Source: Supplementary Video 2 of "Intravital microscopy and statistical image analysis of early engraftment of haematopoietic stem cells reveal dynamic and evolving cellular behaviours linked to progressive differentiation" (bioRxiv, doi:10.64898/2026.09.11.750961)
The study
The authors inject purified haematopoietic stem cells (HSCs) from tomato-expressing donor mice into lethally irradiated recipient mice, then film the transplanted cells and their progeny in the skull (calvarium) bone marrow of living, anaesthetised recipients by combined confocal and two-photon microscopy.

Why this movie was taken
It is part of the basic description of transplanted cells in the marrow. The recipient is a Col2.3-CFP, nestin-GFP mouse. Red/magenta: tomato+ transplanted cells or their progeny; cyan: Col2.3-CFP (osteoblast reporter); green: nestin-GFP (perivascular stromal cells); grey: bone collagen (second harmonic signal); blue: injected Cy5-dextran (blood vessels). The caption says day 2 after transplant, but links the movie to a figure panel showing day 4, so the day is unsure. Single panel. The methods describe 3D stacks flattened to maximum projections, with the transplanted-cell signal segmented by thresholding. One frame every 3 min, 0 to 102 min, clock printed. No scale bar; the text gives a field about 283 µm wide.

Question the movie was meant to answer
What do the individual transplanted cells do over time within the marrow?

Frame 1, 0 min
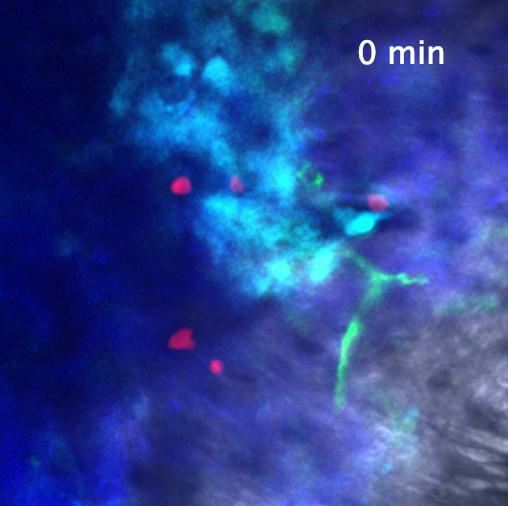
The calvarial marrow here is a soft tissue packed between bone walls, and irradiation has stripped it of most of its own blood-forming cells. Osteoblasts, reported by Col2.3-CFP, form a broad sheet with a few brighter single cells, presumably along an endosteal surface, while collagen fibres mark bone at one edge. A nestin-GFP stromal process branches over tens of micrometres, probably wrapping a small vessel. In normal marrow such cells supply CXCL12 and stem cell factor, which retain and sustain HSCs. The dextran is diffuse rather than confined to sharp vessels, which would fit leakage from irradiation-damaged sinusoids, though flattened depth could also blur it.

Injected HSCs must leave the blood, lodge and then divide to rebuild haematopoiesis. The movie asks whether individual cells stay put, migrate or divide, and near which stroma.

Engraftment is still sparse: five tomato+ bodies lie scattered, with no dense colony. Most are compact and roughly 8–11 µm across, as expected for HSCs or early progeny. Two flank the osteoblast sheet and a third sits against a bright osteoblast, though projection cannot prove contact. Farther away, a larger, lobed cell lies about 25 µm from a small round one; its irregular outline hints at motility, or at two touching cells. Tomato alone cannot separate HSCs from their progeny.

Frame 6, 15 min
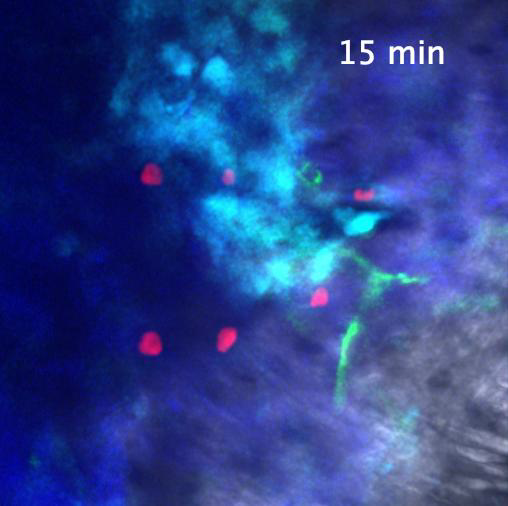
The transplanted cells are crawling through the marrow rather than sitting lodged. Three shift 16–18 µm net, about 1 µm/min, each in its own direction and over a dextran pattern that stays in place, which argues against tissue drift; the osteoblast and stromal images cannot test this, because the same three recur in rotation. The cells move unevenly: the one left of the osteoblast sheet covers most of its path in the first 9 min, whereas the small round one pauses for about 6 min before leaving. The lobed cell stretches around 12 min and rounds up by 15 min without splitting, which favours one motile cell over two touching cells. Such shape changes suggest actin-driven amoeboid migration. The cell within the osteoblast sheet moves only about 5 µm, so behaviour differs between cells.

The cell that lay against the bright osteoblast detaches, moving about 9 µm and opening a gap of roughly 7 µm, while its distance to a small ring-shaped nestin-GFP structure falls from about 26 to 18 µm. It now looks two-lobed, but this alone does not show division.

At 12 min a sixth tomato+ cell appears beside osteoblasts and the nestin-GFP process. No tomato+ cell lay within 50 µm, so division is unlikely; it probably rose from another depth or arrived by blood. The small cell's apparent enlargement is too fast for growth and probably reflects changing depth or shape.

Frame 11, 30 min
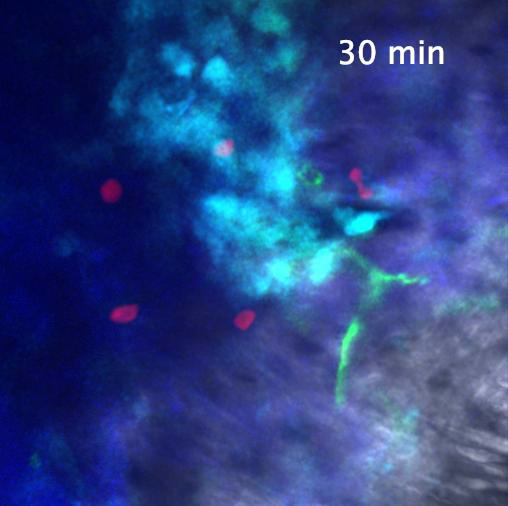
The transplanted cells keep crawling in bursts and pauses, as in amoeboid migration. The cell left of the osteoblast sheet travels about 24 µm at 2 µm/min, then halts and rounds up by 30 min. The formerly lobed cell creeps, then covers roughly 11 µm between 24 and 27 min, elongating as it goes. The cell within the sheet lingers until 21 min, then advances about 14 µm, so its earlier stillness was a pause rather than stable lodging.

The cell that left the bright osteoblast becomes a dumbbell about 21 µm long, its two lobes joined by a thin bridge. The lobe farther from the osteoblast lies nearer the small ring-shaped nestin-GFP structure, and the gap to that structure narrows from about 18 to 14 µm. The cell may be squeezing through a narrow gap or trailing its rear; cytokinesis remains possible, but needs separate daughters to confirm it.

The sixth cell nears the nestin-GFP process, shrinks from 24 min and is gone by 30 min. It probably left the imaged depth, though entry into a vessel or death cannot be excluded. Residence beside this stroma was therefore brief or unresolved.

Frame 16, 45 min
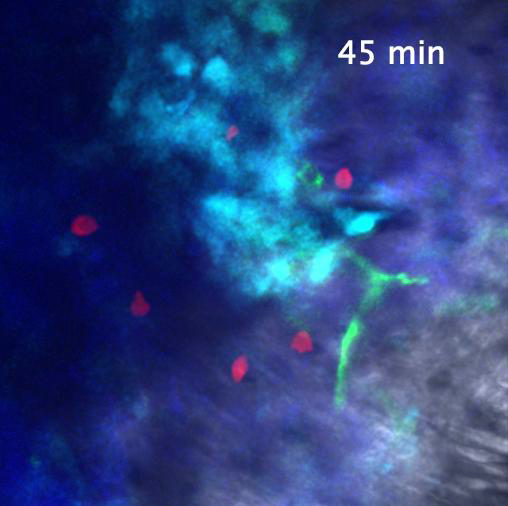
The transplanted cells continue as single migrating cells, and the dumbbell is now resolved: its lobes draw together into one compact body by 36 min, at the end farther from the bright osteoblast. Its area then (about 75 µm²) is no larger than the dumbbell's and similar to the cell's size before it stretched, so this is one cell. That argues against cytokinesis and fits a cell squeezing through a gap and then pulling in its rear, probably by actomyosin contraction. It goes on to close the gap to the small nestin-GFP structure from about 14 to 6 µm, so it has migrated from osteoblast toward stroma, though a directing signal is not shown.

Migration remains uneven between cells. The cell left of the osteoblast sheet, paused at 30 min, resumes and covers about 25 µm. The one below the sheet travels about 27 µm, fastest at first, while the formerly lobed cell changes shape repeatedly but gains only about 10 µm, so protrusion does not guarantee displacement. The cell within the sheet advances about 10 µm as its profile shrinks, probably moving out of the imaged depth.

A tomato+ cell appears roughly 20 µm from the nestin-GFP process at 33 min, is undetected at 36, then returns and enlarges. It may be the lost sixth cell resurfacing, which would weaken death as an explanation, though identity is unproven.

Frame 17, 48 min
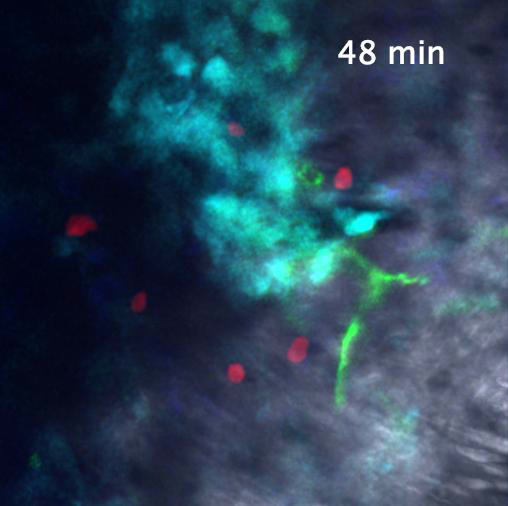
The transplanted cells are in a slow phase of their stop-and-go migration. The cell that reappeared near the nestin-GFP process moves most, about 4 µm (1.4 µm/min), elongating as it runs roughly alongside the process rather than toward it. Its neighbour rounds up after about 3 µm, and the cell within the osteoblast sheet creeps a similar distance and remains detectable. The former dumbbell barely shifts, about 6 µm from the small nestin-GFP structure it has been approaching, so it is pausing after contracting; three minutes cannot establish stable lodging. The cell farthest from the sheet advances one edge while its body hardly moves, probably actin-driven protrusion before any translocation. No cell divides.

The dextran signal, which had faded only about a quarter in 45 min, falls by more than half across the open marrow in this single step, while the tomato+ cells keep their brightness. Leaked dextran would probably not clear so abruptly and uniformly, so an acquisition or display change is likelier. The drop therefore says nothing about vessel repair, and the earlier haze remains ambiguous evidence for sinusoidal leakage.

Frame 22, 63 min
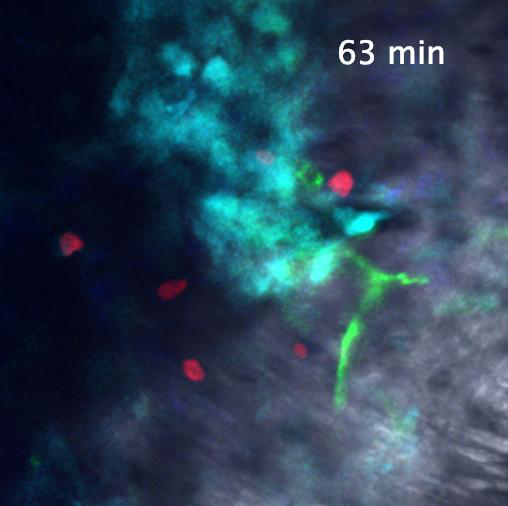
The transplanted cells diverge into crawling and near-stationary behaviours, and all six persist without dividing. The cell below the osteoblast sheet leaves its pause and travels about 24 µm away from the nestin-GFP process, peaking near 3 µm/min at 57–60 min. It turns from round to wedge-shaped with a pointed end, then compacts by 63 min, as expected if actomyosin pulls in its rear. Its upper-left neighbour moves steadily toward the sheet, nearly 20 µm, lengthening as it goes. The cell within the sheet elongates at 51 min, then crosses roughly 22 µm; its fading signal probably reflects depth.

The former dumbbell settles beside the small nestin-GFP structure: it stays within about 5 µm of its position while the gap closes to about 3 µm and its profile grows by half, from roughly 105 to 158 µm². This may be local retention by stroma; flattening or a depth change could explain the growth, and preparation for mitosis is only a guess. The cell beside the branched process barely shifts but shrinks, again probably changing depth. The farthest cell, after protruding, moves about 11 µm by 57 min, then rounds up and pauses over an isolated Col2.3-CFP+ body, so here protrusion did precede translocation and the pause coincides with a possible osteoblast-lineage contact, unproven in projection.

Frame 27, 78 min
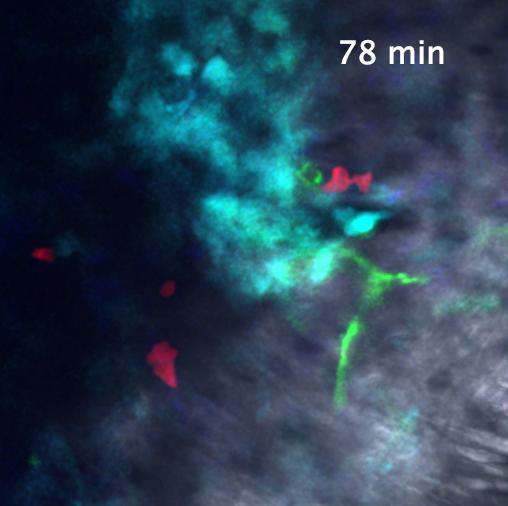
Transplanted cells are now meeting in pairs, and because each partner appears separately before contact, the pairs form by convergence rather than division. Below the osteoblast sheet, a faint tomato+ cell appears about 27 µm from the resident one at 66 min. The gap narrows to roughly 15 µm by 72 min, and by 75 min they form one irregular mass that lengthens by 78 min. Contact or overlap at different depths is likelier than fusion.

The former dumbbell extends a lobe until it abuts the small nestin-GFP structure in projection at 66–69 min. On its other side another cell appears at 72 min, about 17 µm away, then draws nearer until a thin bridge seems to join them. The resident cell shows no matching loss of size, and the joined area (about 257 µm²) is close to the two cells' sum, which weakens my mitosis guess. Shared attractive cues or chance encounters could explain both meetings.

The farthest cell lingers at the isolated Col2.3-CFP+ body, then crawls about 16 µm away from the sheet, fastest at the end (about 3 µm/min), while its neighbour stays put, shrinking and dimming. The cells within the sheet and beside the nestin-GFP process vanish by 66 and 69 min, respectively, probably into unimaged depth.

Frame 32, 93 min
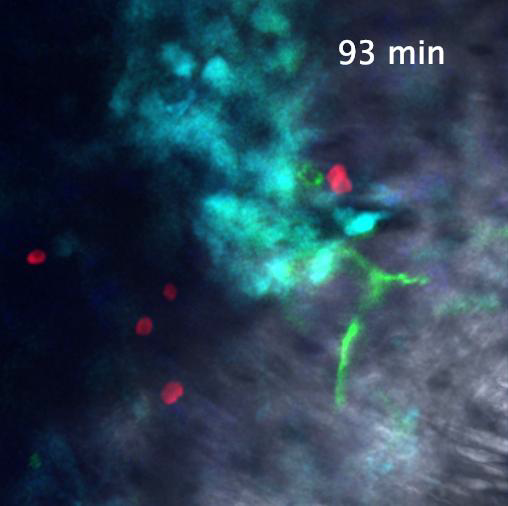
The transplanted cells show that their pairing can be brief. Below the osteoblast sheet, the joined mass becomes two-lobed by 81 min and splits by 84, and the partners then crawl in opposite directions until they are about 40 µm apart. The upper one moves faster, peaking near 2.5 µm/min at 84–87 min. Because both existed before meeting, this is contact or overlap followed by separation, which argues against fusion and does not count as division; which partner is which after the overlap is uncertain.

The pair beside the small nestin-GFP structure instead draws together: the bridge shortens, and by 93 min one body of roughly 13 × 18 µm remains, large enough for two cells overlapping in depth. Its area, about 185 µm², exceeds the resident's 160 before its partner joined. The contraction at 36 min was different: it left a body of only about 75 µm², so single-cell squeezing still fits that event.

The farthest cell rounds up and pauses after its run. Its neighbour stretches about 7 µm toward the sheet, then returns, so it is motile without net progress.

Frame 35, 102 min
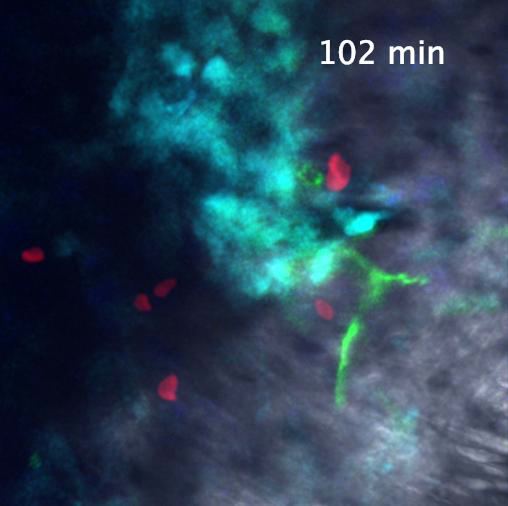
The transplanted cells end the movie still motile, meeting and exploring rather than settling. The upper partner of the separated pair leaves it behind and crawls about 15 µm along a curved path, slowing from nearly 3 to about 0.5 µm/min. It closes on its upper-right neighbour from 24 to roughly 15 µm, but they have not touched. That neighbour stretches to a point, while the lower ex-partner and farthest cell mostly change shape, gaining only a few micrometres.

A small, faint tomato+ cell appears between osteoblasts and the nestin-GFP process at 96 min, then enlarges and moves about 8 µm toward the process. It probably rose from another depth and may be the cell lost there earlier.

The exception is the merged body, which stays within about 3 µm of the small nestin-GFP structure, lengthening to about 21 µm without separating. Its area (about 190–240 µm²) stays above the resident cell's 160 before its partner joined, which favours two overlapping cells, though one spread cell is not excluded.

Across 102 min, no division is confirmed. This short window says little about proliferation, but shows intermittent migration and transient encounters.

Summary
Transplanted HSCs must lodge and multiply to rebuild blood in irradiated marrow. At this early stage, the tomato+ cells (HSCs or progeny) are sparse and mostly crawl singly among Col2.3-CFP osteoblasts, nestin-GFP stroma and bone. Five cells are visible at 0 min. By 15–30 min most are moving in bursts of up to about 2–3 µm/min, separated by pauses and changes of shape, probably amoeboid migration driven by actomyosin. One cell leaves a bright osteoblast, becomes a dumbbell by 30 min, is compact by 36 min and closes on a small nestin-GFP structure, from about 26 µm at 0 min to 6 µm at 45 min and 3 µm at 63 min, where it then stays. Cells also vanish and appear, probably by changing depth. Between 66 and 78 min, separate cells converge into two pairs. One pair splits by 84 min and its partners move about 40 µm apart; the other becomes a single body by 93 min. At 102 min six bodies remain, most of them scattered. The extra body probably reflects cells entering view, since no division is confirmed.

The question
Partly answered. Most individual transplanted cells migrate intermittently, explore the marrow and sometimes meet briefly, while at least one becomes nearly stationary. The 0, 30, 48, 78 and 102 min frames show the farthest cell travelling, and the former dumbbell holding its place beside nestin-GFP stroma from 48 min. Cells move in different directions while the dextran pattern stays in place, which argues against tissue drift. The osteoblast, stromal and bone images recur in sets of three, so they locate cells but cannot show whether the stroma itself moved or changed. The frames at 66–84 min show pairing followed by separation.

The movie does not show stable lodging, which needs longer filming, or reveal division rates. Tomato cannot distinguish HSCs from progeny, flattened depth leaves contact and identity uncertain, and diffuse dextran cannot place cells inside or outside vessels.

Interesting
1. The farthest cell moves about 90 µm net away from the osteoblast sheet, pausing at about 57–66 min over an isolated Col2.3-CFP+ body, whereas its neighbour retreats and returns, ending about 30 µm from its start. This could reflect different cell states or local guidance. The difference is clear, its cause is not. In unirradiated adult tibia, Hlf-reporter HSCs moved only about 0.1 µm/min (PMC9346000), so transplantation, irradiation or progeny identity may raise motility. Track many cells in 3D with an HSC reporter, then block CXCR4.

2. Neighbours need not be sisters. Cells converge by 75 min and separate by 84 min, and two others end about 15 µm apart at 102 min after approaching. Snapshots could therefore mistake encounters for clones. I am fairly confident for these cells; transplanting mixed-colour HSCs would measure how common this is.

3. The former dumbbell travels from osteoblast to a small nestin-GFP structure, then stays within about 5 µm from 48 to 102 min. It enlarges from about 105 to 160 µm² before a second cell joins it, and the joined body keeps about 190–240 µm². Arrest beside stroma is clear in projection; retention by that stroma is a guess, two overlapping cells probably explain the later size, and preparation for mitosis is less likely. Unflattened stacks, a cell-cycle reporter and stromal ablation would help separate these.

